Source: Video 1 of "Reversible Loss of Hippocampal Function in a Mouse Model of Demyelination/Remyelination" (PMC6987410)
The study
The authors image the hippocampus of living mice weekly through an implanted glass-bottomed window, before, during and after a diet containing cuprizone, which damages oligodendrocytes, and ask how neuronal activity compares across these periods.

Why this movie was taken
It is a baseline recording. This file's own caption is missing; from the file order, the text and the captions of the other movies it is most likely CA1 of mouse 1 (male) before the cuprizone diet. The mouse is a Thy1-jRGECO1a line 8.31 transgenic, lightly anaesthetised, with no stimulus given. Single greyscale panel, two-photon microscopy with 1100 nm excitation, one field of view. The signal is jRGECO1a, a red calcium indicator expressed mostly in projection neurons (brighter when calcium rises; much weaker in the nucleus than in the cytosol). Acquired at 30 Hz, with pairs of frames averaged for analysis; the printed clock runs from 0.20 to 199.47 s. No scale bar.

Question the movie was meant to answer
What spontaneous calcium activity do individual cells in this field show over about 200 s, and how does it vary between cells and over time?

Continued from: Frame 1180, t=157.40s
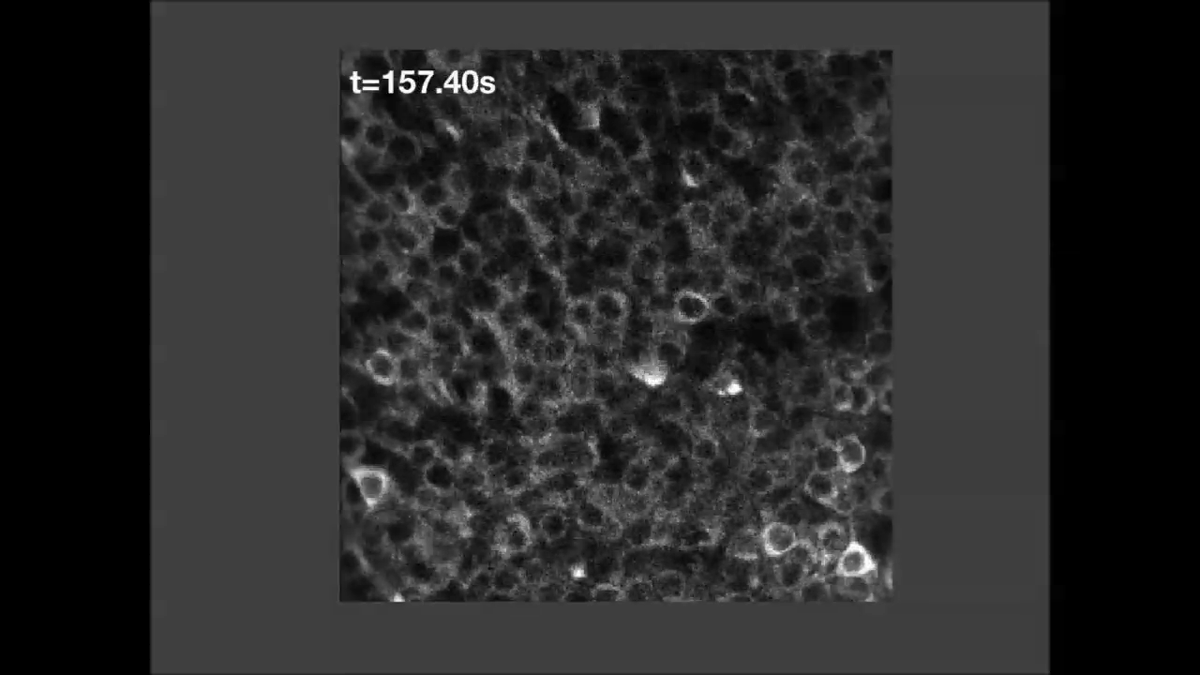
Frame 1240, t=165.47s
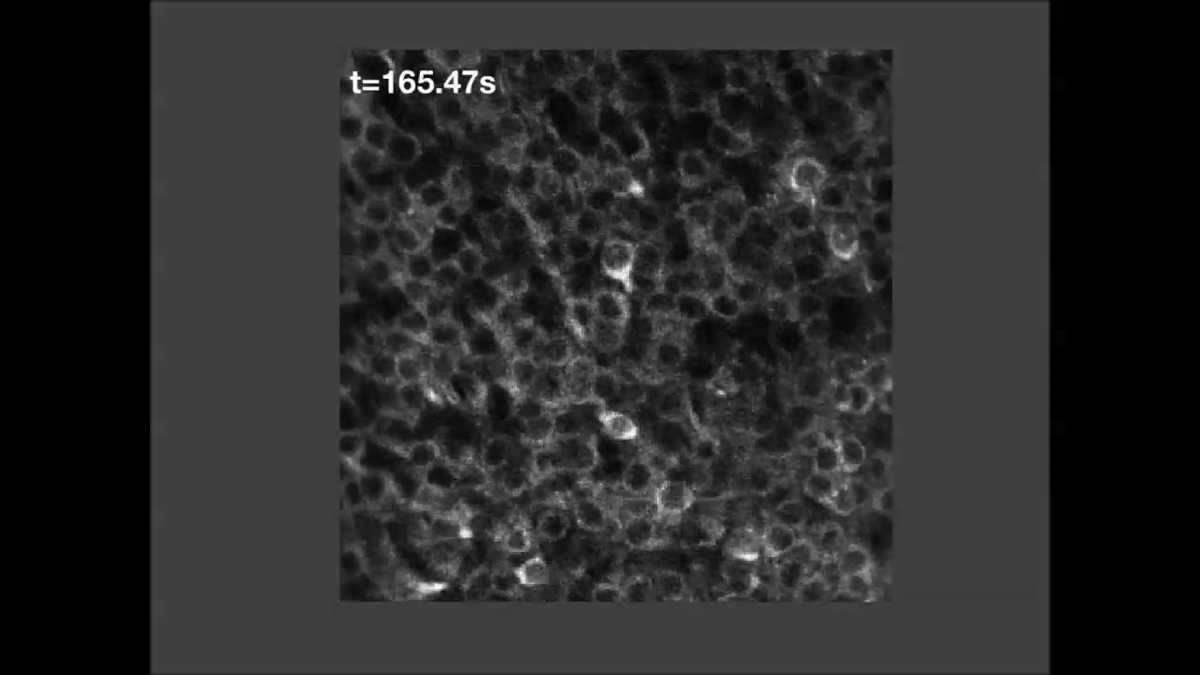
Firing falls back to a few cells at a time and then rises again in another scattered subset. The two compact bodies and the bright lower-right somata of 157.40 s are near baseline by 158.60 s, as one-second calcium clearance predicts. One central ring instead fades to about a quarter of its 157.00 s peak by 157.80 s and brightens fully again at 158.60 s, so that neuron fired a second burst before dimming by 160.27 s, when other cells take over.

Activity is low from 161.47 to 164.27 s, with the layer nearly silent at 163.87 s. A soma near the right edge is bright at 162.67 s, falls by 163.87 s and rises again at 164.27 s, so it fired repeatedly. Its adjacent neighbour had burst strongly near 161.07 s and stays quiet through this, so the two are not locked together.

By 165.47 s somata across the layer have raised calcium, one of them extending into a bright process, probably the base of a dendrite. An upper-right neuron active near 161.07 s and a flattened structure near the bottom edge bright at 162.67 s both return after dimming. Renewed shared drive or chance overlap of repeaters could produce this rise.

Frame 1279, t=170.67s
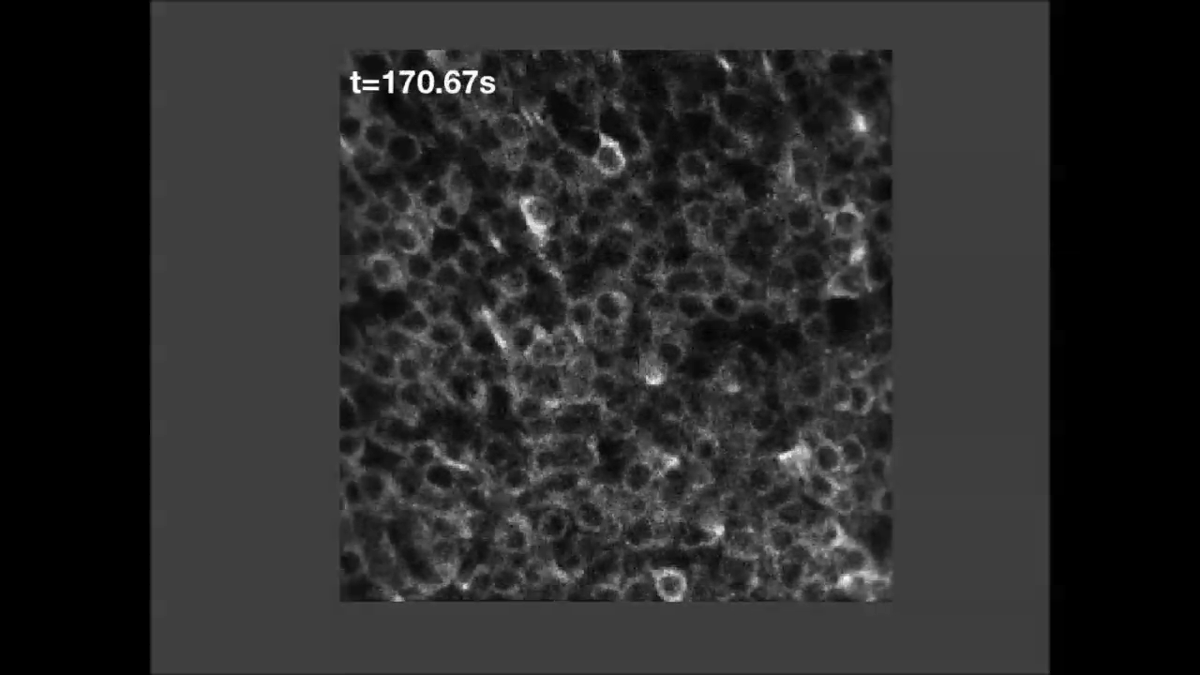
Activity shifts rapidly between small groups, nearly stops, then rises again across the layer. At 166.27 s several lower-right somata have raised calcium in their cytosol, including three close neighbours. All three were at baseline 0.4 s earlier and have lost most of their signal by 167.07 s, so these bursts were brief and nearly coincident; shared local input could recruit such neighbours.

By 169.07 s one bottom-edge neuron dominates an otherwise quiet field. It was bright at 167.07 s, near baseline by 168.27 s and is low again by 169.87 s, so it fired two separate bursts. On the left side, a compact body is bright at 167.87 s and the ring-shaped soma touching it at 169.87 s, so these are probably two neighbouring cells taking turns rather than one repeater.

At 170.67 s activity is scattered widely: an upper neuron active at 167.87 s returns more strongly, and another soma extends into a bright process, probably a dendrite. The resting rings are unchanged, so a plane shift is unlikely; renewed shared excitation could link these cells and the many bright fragments, though chance overlap remains possible.

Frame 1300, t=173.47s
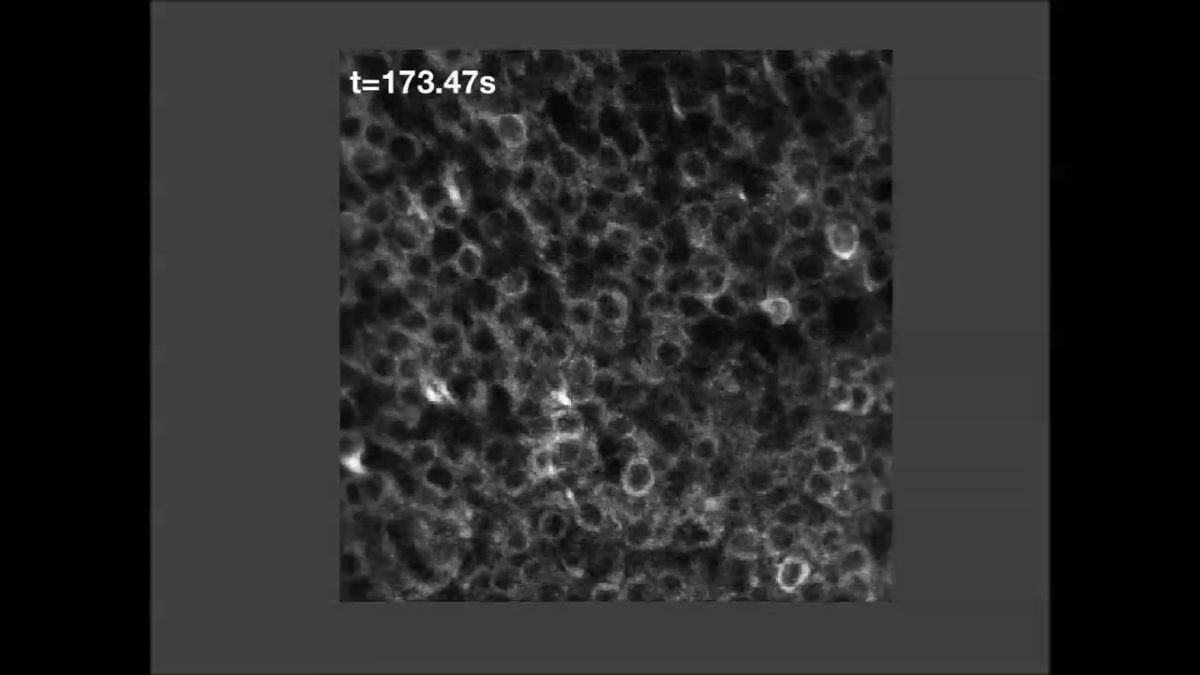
The broad activity breaks up within 0.4 s, and firing passes to a few neurons at a time before another scattered group joins. Sites that brightened at 170.67 s have lost over half their signal by 171.07 s, the same rate as single transients elsewhere in the recording. The surge is therefore explained by brief bursts ending normally, without a shift of the imaging plane.

Two touching central cells are raised at 171.07 s and fading by 171.47 s, when the soma just below them is intensely bright. That soma dims by 171.87 s and is near baseline by 172.67 s, a clear single transient. Two well-separated neurons, one lower central and one upper left, then brighten between 171.87 and 172.67 s and decline together by 173.47 s. Shared input could align such distant cells, but chance could too.

At 173.47 s different somata near the right side and bottom edge carry raised calcium, with compact bodies on the left, so turnover continues.

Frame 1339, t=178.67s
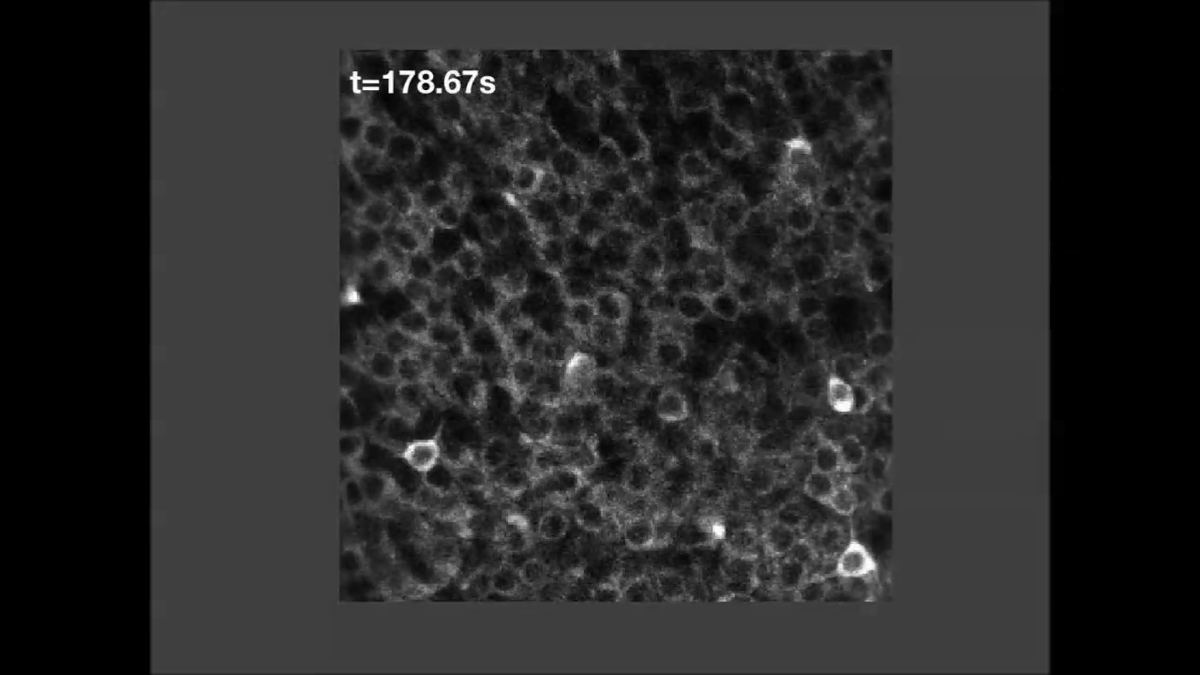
The main event is a broad surge at 174.67 s, between stretches of scattered firing. The compact bodies bright at 173.47 s are near baseline by 174.27 s, when three scattered somata carry raised calcium. One of these grows stronger at 174.67 s as many other sites light up within 0.4 s: upper and right-side somata, a left-edge cell and slanted processes. Most have faded markedly by 175.07 s. The resting rings do not change, so shared excitation or brief disinhibition is likelier than a plane shift.

One lower central neuron then gives a clear single transient: dim at 174.67 s, intense at 175.07 s and mostly faded by 175.87 s. A soma farther down near the right edge and a central one each burst twice, but out of step: the central cell starts first near 176.3 s, the right-edge cell first near 178.3 s. This argues against one triggering the other in fixed order. A lower soma co-active at 177.07 s simply decays.

At 178.67 s two new neurons have intense cytosolic calcium, with thin processes, probably dendrites, leaving their angular somata.

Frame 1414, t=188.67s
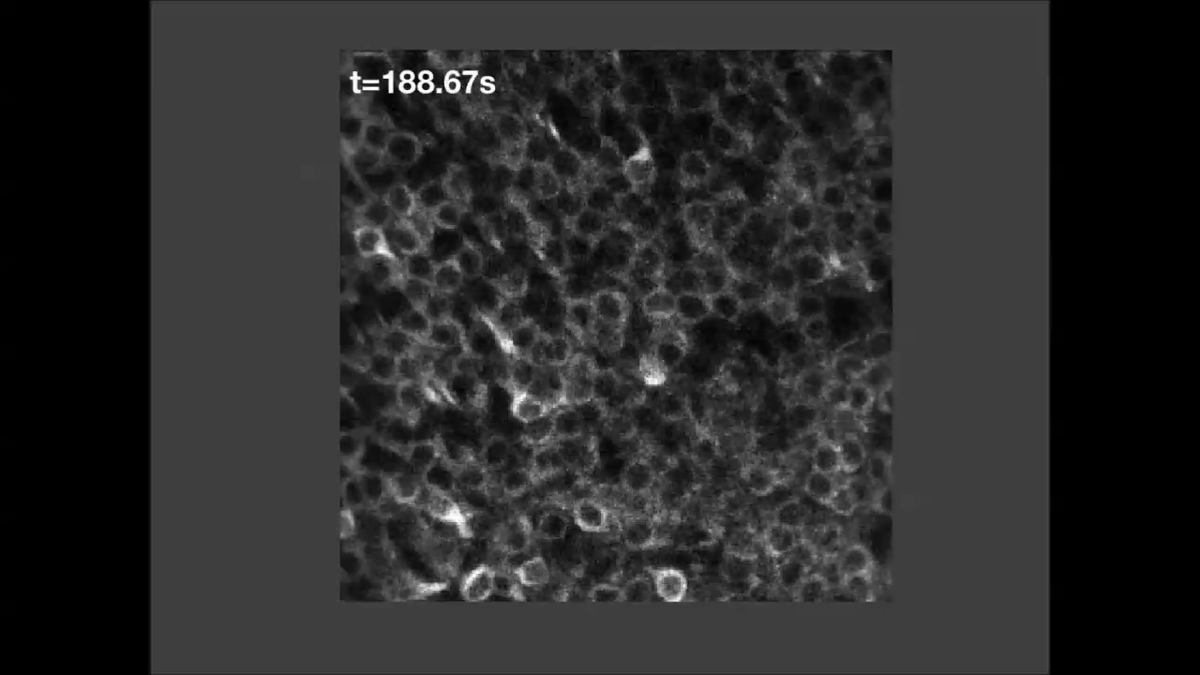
Activity collapses almost to one cell, then rebuilds through repeat firing and fresh recruits. At 180.27 s a single neuron near the right edge dominates, its cytosol intense along with a short process, probably a proximal dendrite sharing the calcium rise. It fades, fires again near 181.07 s, is dim by 181.87 s and bright once more, process included, at 185.47 s: three separate bursts.

Other repeaters include a central compact body, active at 183.87 and 188.67 s, and a lower ring, active at 181.87 and 188.67 s. The right-edge soma that had burst twice near in time to a central cell brightens again at 181.87 s, but its partner does not, which weakens the case for fixed coupling.

From 185.47 s activity is broader, but its members change: three neighbouring left-side somata are raised together at 187.07 s and fade by 188.67 s, when other somata and slanted processes take over. Rising shared drive with varying local recruitment is plausible; chance overlap remains possible.

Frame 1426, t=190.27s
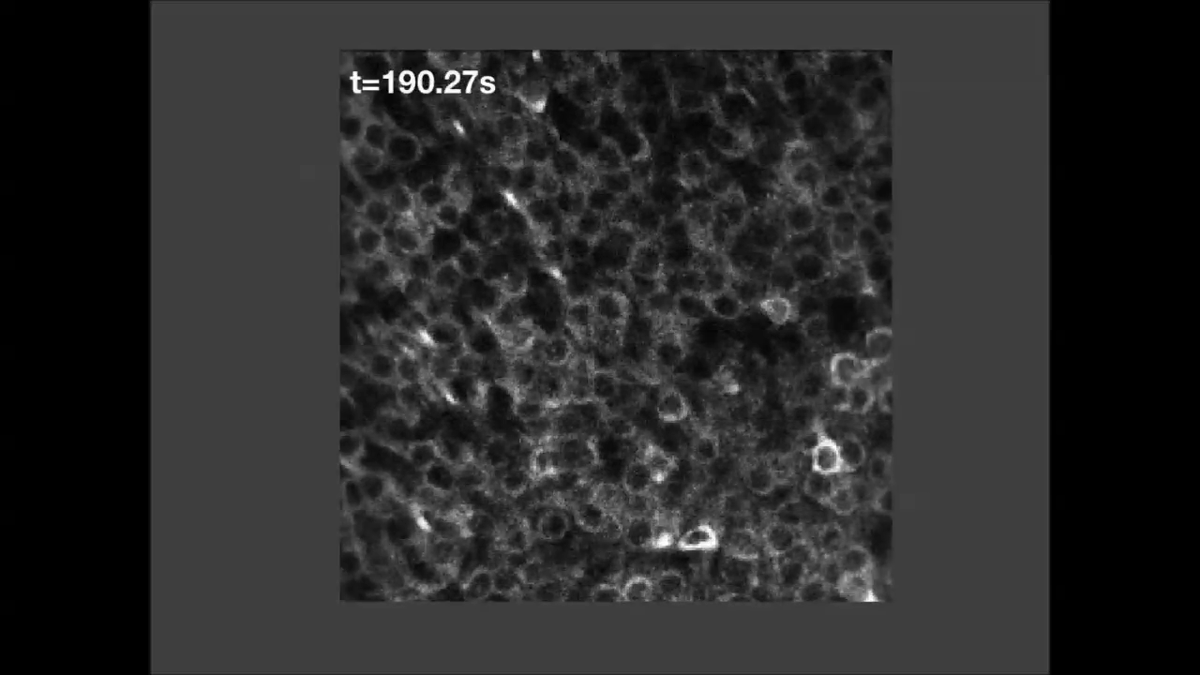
Activity turns over almost completely in 1.6 s, as one scattered group recovers and another fires. The bottom-edge somata and central compact body bright at 188.67 s fade over about 0.4 to 0.8 s as calcium is cleared, with the lower ring lagging slightly. Only a few neurons replace them at first: one to the lower right is bright at 189.07 s and mostly dim by 189.47 s, and a bottom-edge soma, beside one just recovering, peaks near 189.87 s and has dimmed by 190.27 s.

By 190.27 s a flattened lower soma and one toward the right edge have intense cytosolic calcium. A compact body touching the flattened soma, bright at 189.07 s and dimmer between, is bright again, so it burst twice within 1.2 s; only its second burst coincides with its neighbour's.

Three slanted segments roughly in line also brighten: the lowest peaks at 189.87 s, the middle and upper ones at 190.27 s. They may be one dendrite weaving through the plane, but the different timing also suits separate processes. The resting rings are unchanged, so shared excitation or independent bursts are likelier than a plane shift.

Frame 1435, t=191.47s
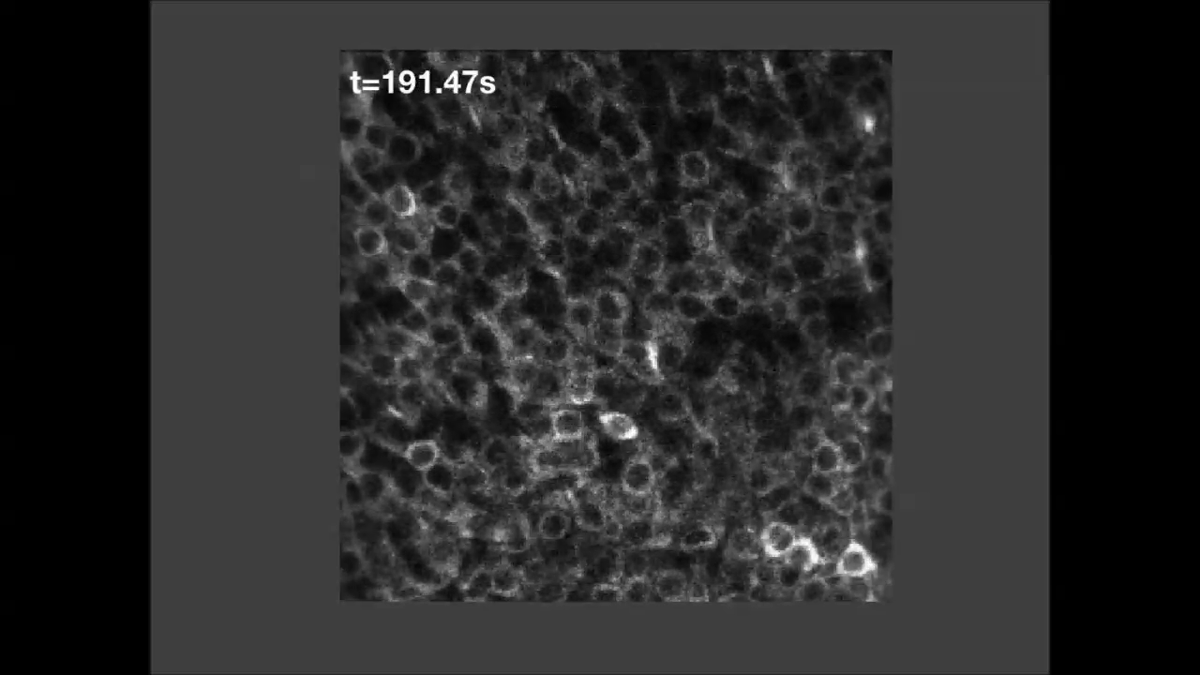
Firing moves from one local cluster to another, with neighbouring neurons joining at slightly different times. The flattened lower soma and the right-edge soma decline steadily and are near baseline by 191.47 s, so each shows one transient cleared in about a second. The touching compact body is mostly dim by 190.67 s, again decaying on its own schedule.

A left-side soma and a central one are already raised at 190.67 s. By 191.07 s two neurons close to the left one have joined, as has another farther down, and all four are fading by 191.47 s. The central cell also fades, while a nearby spindle-shaped soma becomes intense. Three lower-right somata, two of them touching, go from dim to bright within the last 0.4 s, so their onsets are close together.

Shared local excitation or brief release from inhibition could recruit such neighbours, though chance remains possible; the scattered order gives no clear evidence of a travelling wave. The three in-line segments fade too, as calcium recovery in a dendrite would predict.

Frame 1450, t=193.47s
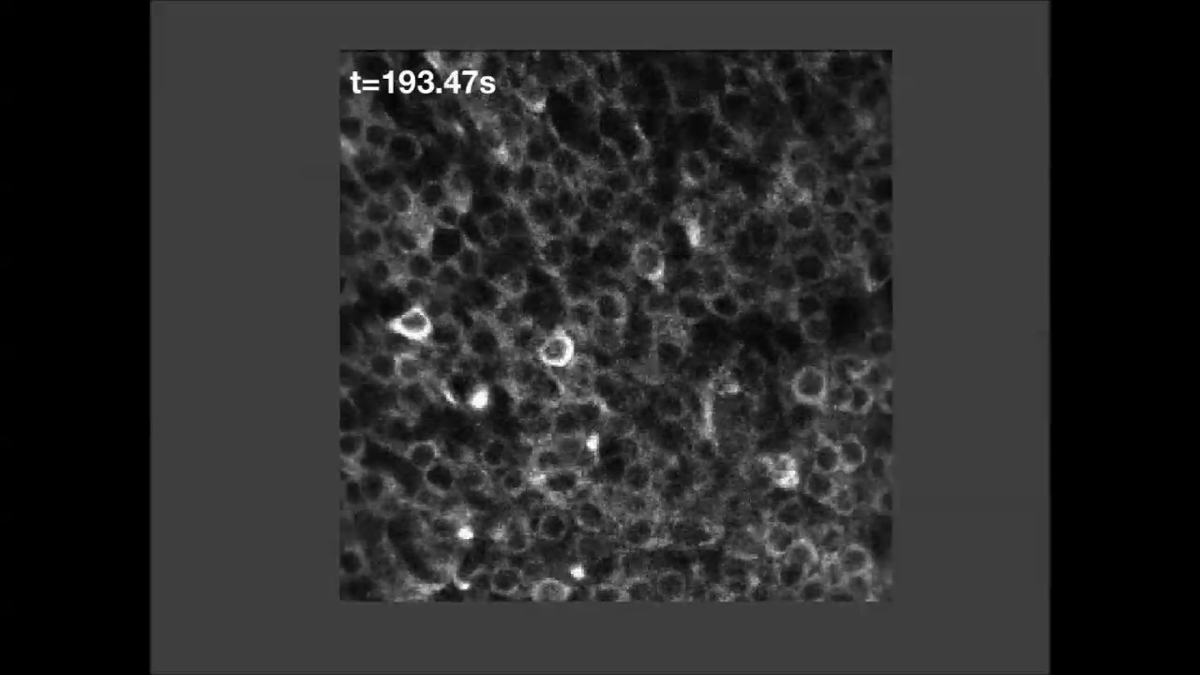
The layer passes through another lull in somatic firing and then recruits a new scattered group almost at once. The three lower-right somata dim markedly by 191.87 s and are near baseline by 192.27 s, a brief shared recovery. The spindle-shaped soma fades mostly within 0.4 s, so it probably fired only a short burst. A lower-left neuron, still slightly raised at 191.47 s, instead brightens at 191.87 s before declining, so it fired again.

Firing then thins: a right-side soma is bright at 192.67 s and largely recovered by 193.07 s, when few somatic rings stand out, although several compact fragments are still raised or newly active. By 193.47 s two well-separated neurons, one left and one central, have intense cytosol around dark nuclei, and four other compact bodies, probably grazed somata or dendrites, are bright too. All of these were dim 0.4 s earlier. Such close onsets across distant cells suit a shared excitatory volley or brief disinhibition, but chance overlap remains possible.

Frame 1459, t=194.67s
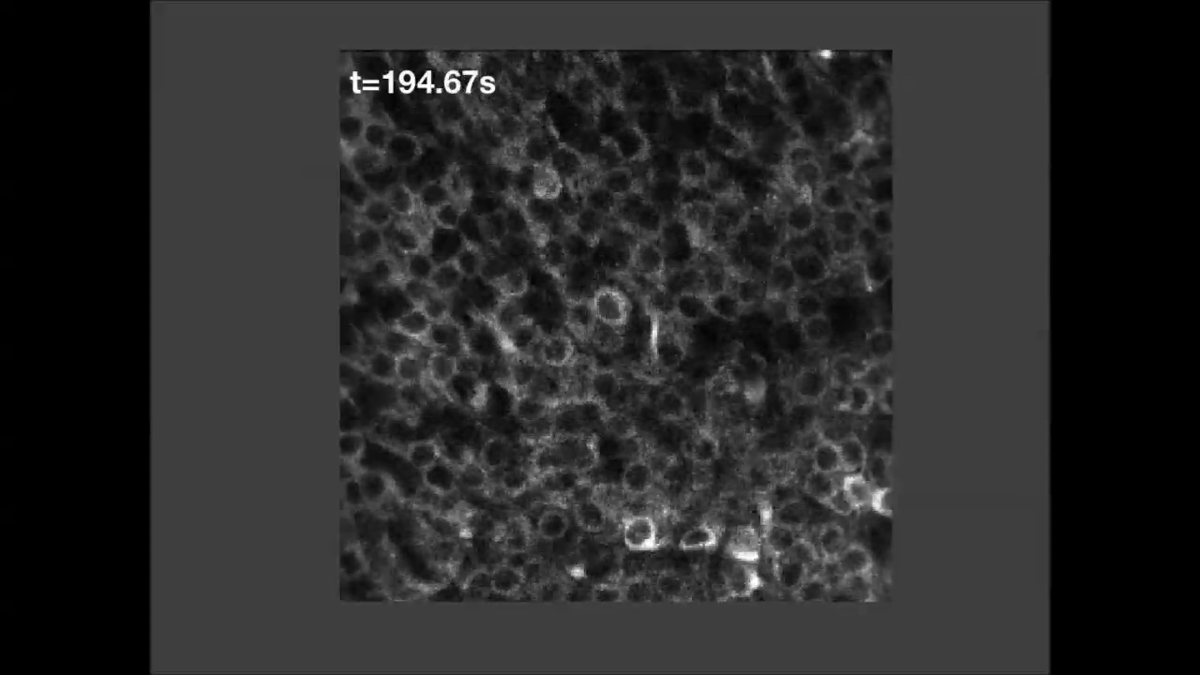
Firing passes from well-separated neurons to a local group in the lower part of the layer. The left and central somata bright at 193.47 s fade clearly within 0.4 s and are close to baseline by 194.27 s, as calcium clearance predicts. One bottom-edge compact body instead dims, brightens again at 194.27 s and fades, so it fired twice.

The flattened lower soma brightens at 193.87 s and stays raised through 194.67 s, suggesting repeated or prolonged firing. Only in the last 0.4 s do somata on either side of it and two near the right edge become intense, along with a thin central process, probably a dendrite. Shared local excitation or brief disinhibition could recruit the late group, but the flattened soma's 0.8 s lead argues against one common onset; chance remains possible.

The lower somata share an abrupt straight lower border that is also there when they are quiet, so it is a fixed edge, perhaps a registration distortion, that makes the "flattened" soma look flat, and not a change in the cell.

